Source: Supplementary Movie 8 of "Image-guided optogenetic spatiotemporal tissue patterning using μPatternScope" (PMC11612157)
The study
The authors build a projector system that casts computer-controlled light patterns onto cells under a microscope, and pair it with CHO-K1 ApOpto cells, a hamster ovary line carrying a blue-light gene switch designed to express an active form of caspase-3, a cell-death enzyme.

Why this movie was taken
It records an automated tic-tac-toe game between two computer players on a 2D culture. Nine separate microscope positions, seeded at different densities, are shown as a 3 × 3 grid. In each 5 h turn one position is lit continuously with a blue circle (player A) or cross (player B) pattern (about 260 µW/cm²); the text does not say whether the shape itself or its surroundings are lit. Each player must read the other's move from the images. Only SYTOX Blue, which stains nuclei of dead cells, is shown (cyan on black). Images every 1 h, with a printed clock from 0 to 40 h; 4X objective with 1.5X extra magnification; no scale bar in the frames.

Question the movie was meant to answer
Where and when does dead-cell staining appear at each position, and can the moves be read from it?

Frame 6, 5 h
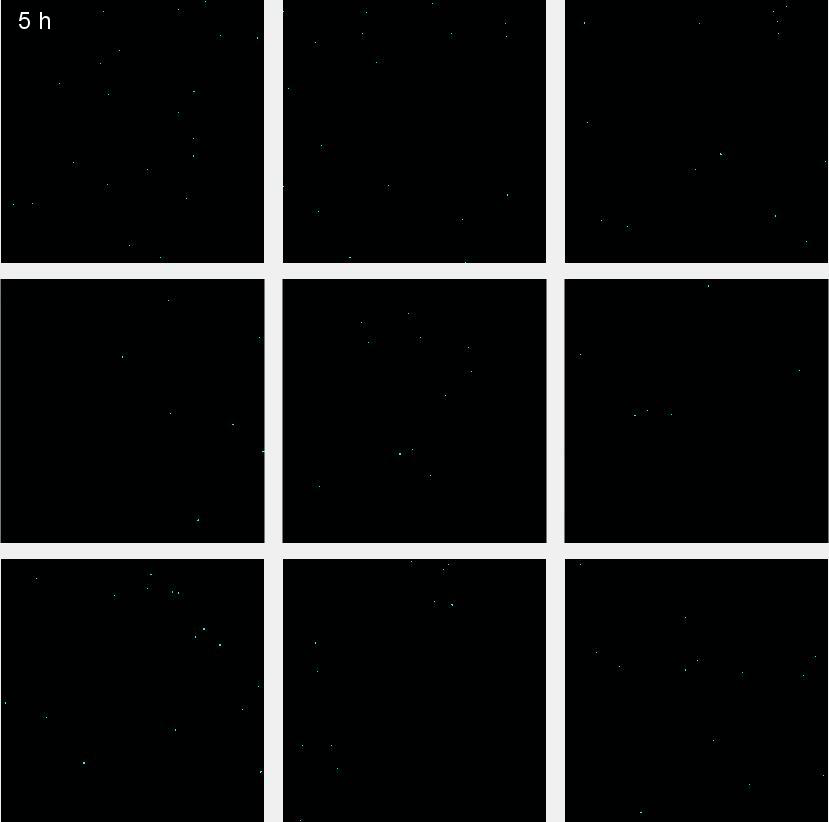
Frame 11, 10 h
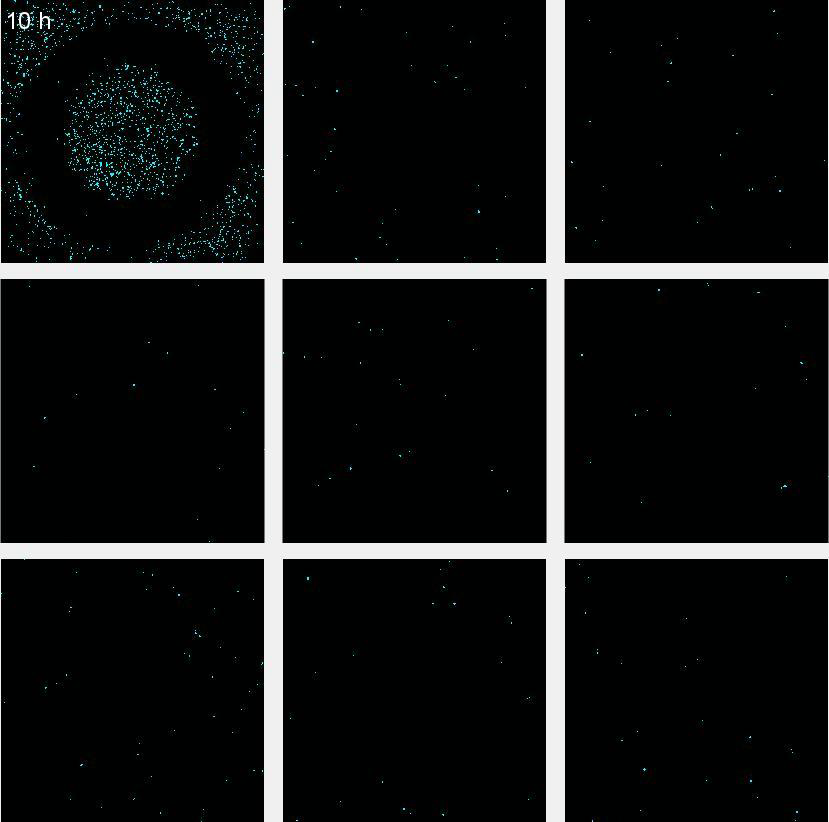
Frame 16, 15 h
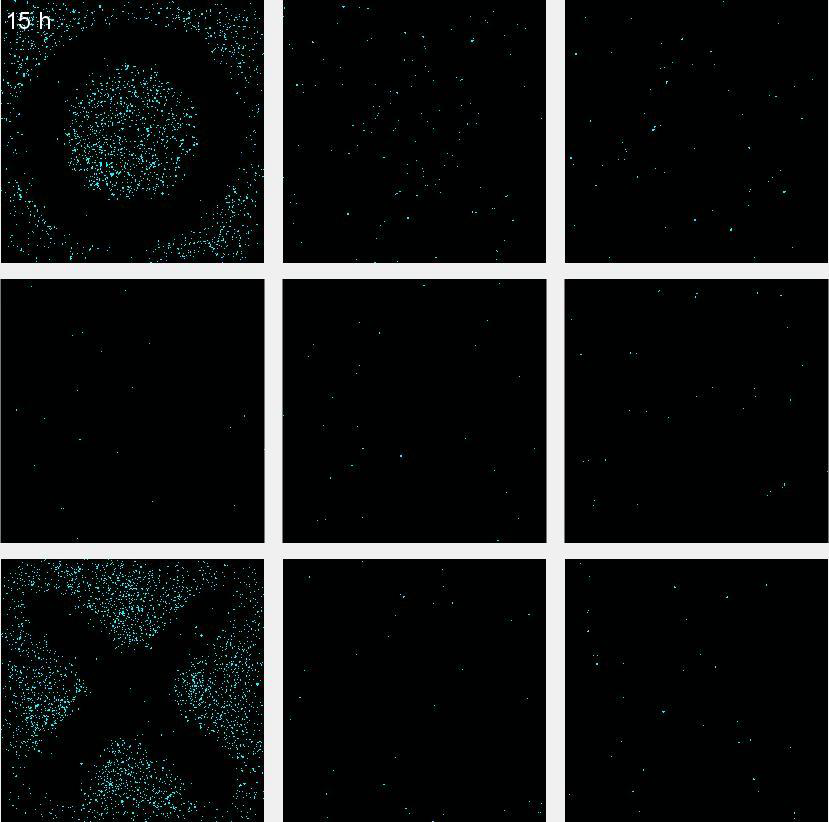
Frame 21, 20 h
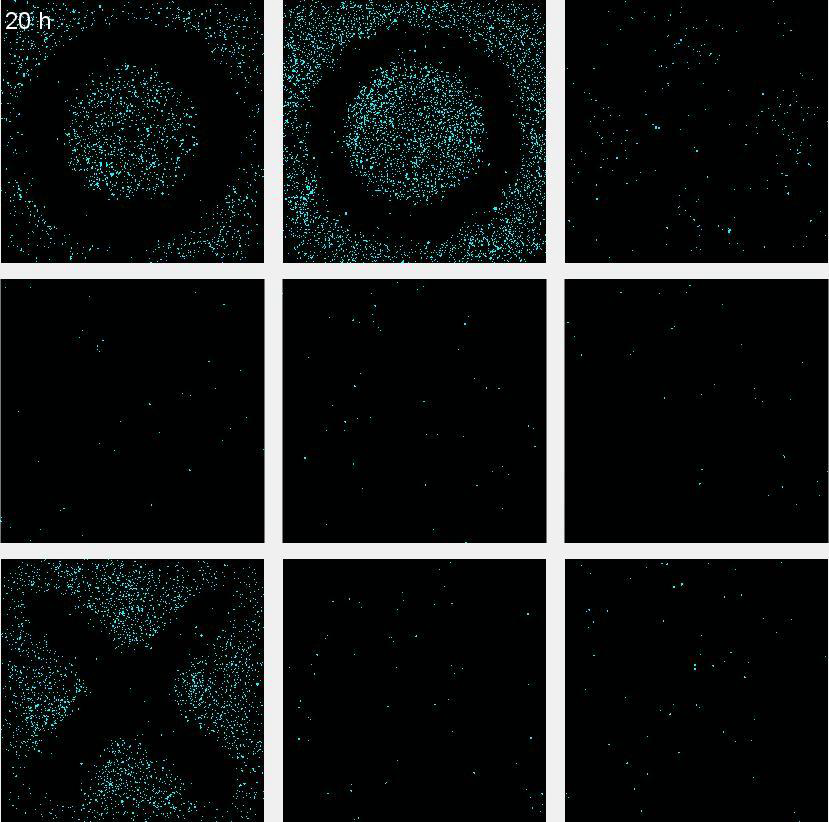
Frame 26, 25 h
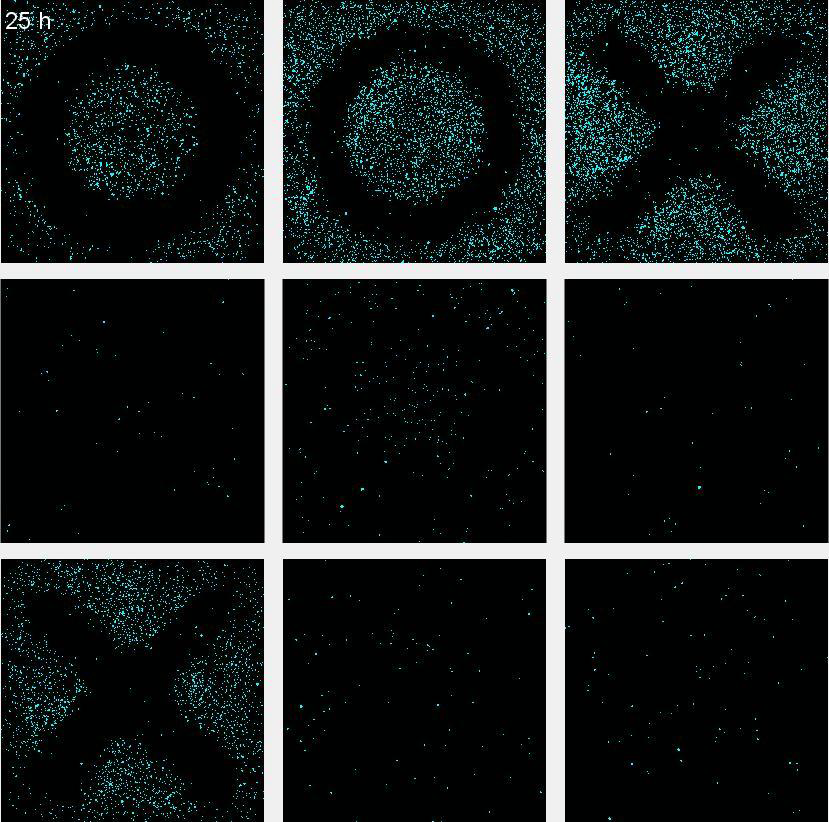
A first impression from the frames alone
Cultures played later cross into membrane failure sooner after light-on. The frames show the first two moves gathering staining about 6 h after light-on. The centre and bottom-middle cultures already show patterned death at 25 h and about 29–30 h, 4–5 h after light-on. The share of final dead nuclei already stained at light-off was counted in the notes at about 1–3% in the first three moves, 7–9% in the fourth and fifth, and 18% in the sixth. The background does not predict a faster killing clock. Inferred possibilities are denser and older cultures, slow dark leak of the caspase-3 switch, priming by stress or repeated imaging, or simply more cells making the early tail visible. The study's tie game, which used another position order, shows the same trend, so age is favoured over position.

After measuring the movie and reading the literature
Cultures lit later in the game die sooner
In two automated games, cells lit in later turns generally took up the dead-cell stain sooner after light-on than cells lit in the first turns (about 1.2 hours sooner in one game); having more cells in view does not explain it, but later turns were also meant to use more thinly seeded cultures, so age and seeding cannot be told apart.

The decisive test, sister cultures at matched density and different ages, does not exist in these data, so the cause stays untested. What can be seen is timing.

These hamster cells carry a blue-light switch that makes active caspase-3, so a fixed dose of light should start a roughly fixed countdown to membrane failure. It is not fixed. I took each lit region from the projection movie and measured stained area against hours since light-on. At light-off, 5 h, the seven win-game cultures had 0.2, 1.0, 1.4, 2.7, 3.2, 5.3 and 5.4 % of their 10 h stain. The time to one tenth fell from 6.8 to about 5.5 h, shortening in 5 of 6 steps. The first reader's percentages come out of spot counts, but crowding inflates those. 'Final' means 10 h, because played panels are frozen copies afterwards.

The reader's own refutation was that more cells simply show the early tail. It fails. Overlaying rotated copies of the two slowest cultures quadrupled stained density without moving the clock. The tie game, nine turns in another order, repeats the overall trend (rho 0.88; 0.83 without its extreme last turn). There turn and final dead density come apart: among tiles of equal density, 5 h staining is 1.2 % in turn 1 and 17.9 % in turn 9.

The trend has limits. Two of eight tie steps reverse, turns 4-8 are flat, and moves 6 and 7 are level. It is best described as slow first turns, a faster middle and one very fast last turn.

Brighter light is unlikely: projection snapshots do not rise, though each turn has only one. Imaging light is a fair suspect because the excitation is blue, but the game imaged every 5 h is ahead of the hourly game in 6 of 7 matched turns. Stray light, dark leak and residual erythromycin are not excluded.

I put a difference in culture state at about 55 %; its cause is inferred. The reader favoured age over position, but the authors seeded at different densities and played more confluent positions first, so turn order is tied to seeding as well as age. A fresh gradient culture already had 8-16 % of its 10 h stain at 5 h in its brightest segment (Fig. S8 setup), so freshness alone need not slow cells, although scale differs.

The nearest paper is the source itself, which gives onset against light intensity only. I found no comparison across turns there or in the papers searched and partly read. The result is real in 16 cultures of one line and modest: a practical warning that kill-switch delay can depend on culture history.

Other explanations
1. More cells sampling the same delay distribution (the reader's stated refutation): rejected as the cause by overlays of 2 of 2 slow cultures and by density-matched tie tiles; <5 %. Final dead density is only a stand-in for total cells. Within panels, density has no consistent effect once local light is allowed for (partial rho -0.40 to 0.18, 7 panels).
2. Priming by imaging light: SYTOX excitation 440/20 nm and GFP 470/24 nm, 300 ms each, could drive a LOV switch. But the win game was imaged hourly and the tie game every 5 h, and the less-imaged tie game is ahead in 6 of 7 matched turns. Disfavoured as main cause, about 7 %.
3. Stray projection light or dark leak raising caspase before light-on: compatible with slowly rising background (unplayed panel stained area 3 to 190 px over 40 h), which may equally be ordinary death; not excluded, about 15 %.
4. Brighter light in later turns: one snapshot per turn is equal within shape in the win game (circles 178-183, crosses 200-204) and falls slightly in the tie game (circles 196 to 187); about 3 %. Local light does speed staining within all 7 panels (partial rho 0.31-0.75), which is a positive control.
5. Turn-clock drift: hourly light timing is not documented because snapshots repeat. Tie images were described as taken at turn end, so drift would have to act twice; about 5 %.
6. Warm-up or stain loading at session start: cannot explain the continuing shift to move 6 or tie turn 9, and the fresh gradient culture was not slow; about 5 % as whole cause, possible contributor to turns 1-3.
7. Residual erythromycin (shields cells): clones were kept in it and passaged once without it before tests; game-day handling not stated; about 5 %.

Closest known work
PMC11612157 (source, opened): same images; reports onset depending on light intensity, not on turn, age or seeding. This is the nearest. What is left as new is only the measured shift across turns in its two games.
PMC11612184 (companion gene-switch paper, passages opened): same erythromycin-protected switch strategy, driving necroptosis, with SYTOX Blue; passages read give 24 h death and a light dose-response, not delay against culture age or density.
PMC10754905 (optogenetic caspase-8, passages opened): blue-light apoptosis with a caspase-8 activity time course; transient transfection and oligomerisation, no test of culture age in passages read.
PMC4461398 (fractional killing, passages opened): rate of caspase-8 activation decides single-cell death under TRAIL and death time varies widely between cells; offers a mechanism by which cell state could alter timing, but no age or seeding comparison in passages read.
PMC12207406, PMC10721950 (search abstracts only, not opened): light-controlled expression and dark background; not death timing.

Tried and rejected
Tried to explain the shift away: (a) merging of nuclei: inflates counts (overlaying move 2 fourfold raises 5 h count share from 1.2 to 3.2 %) but leaves the area 10 % time unchanged; (b) threshold or stain brightness: no material change from 30 to 150, median spot peaks 180-200 throughout; (c) circle versus cross: both rise in the win game (0.2, 1.4, 3.2, 5.4 % and 1.0, 2.7, 5.3 %); in the tie game crosses rise at each step (3.2, 5.0, 5.1, 6.7 %) but circles dip once (1.4, 1.9, 7.5, 5.7, 15.9 %); (d) uneven light: disc-only repeats it; (e) local density within panels: no consistent effect; (f) unpatterned background death: after subtracting dark-region counts, move 7 falls to 11 %, below move 6 at 18 %.
Against the reading: win game alone has turn and final density perfectly rank-correlated, so it cannot separate them; win-game density bins are thin and not strictly ordered; tie turns 3 and 6 reverse, turns 4-8 are flat; density-matched turn 3 tiles are lower than turn 1; gradient culture was fast though fresh, and its exact value depends on threshold.
Not done: live-cell denominator, true plateau, raw images.

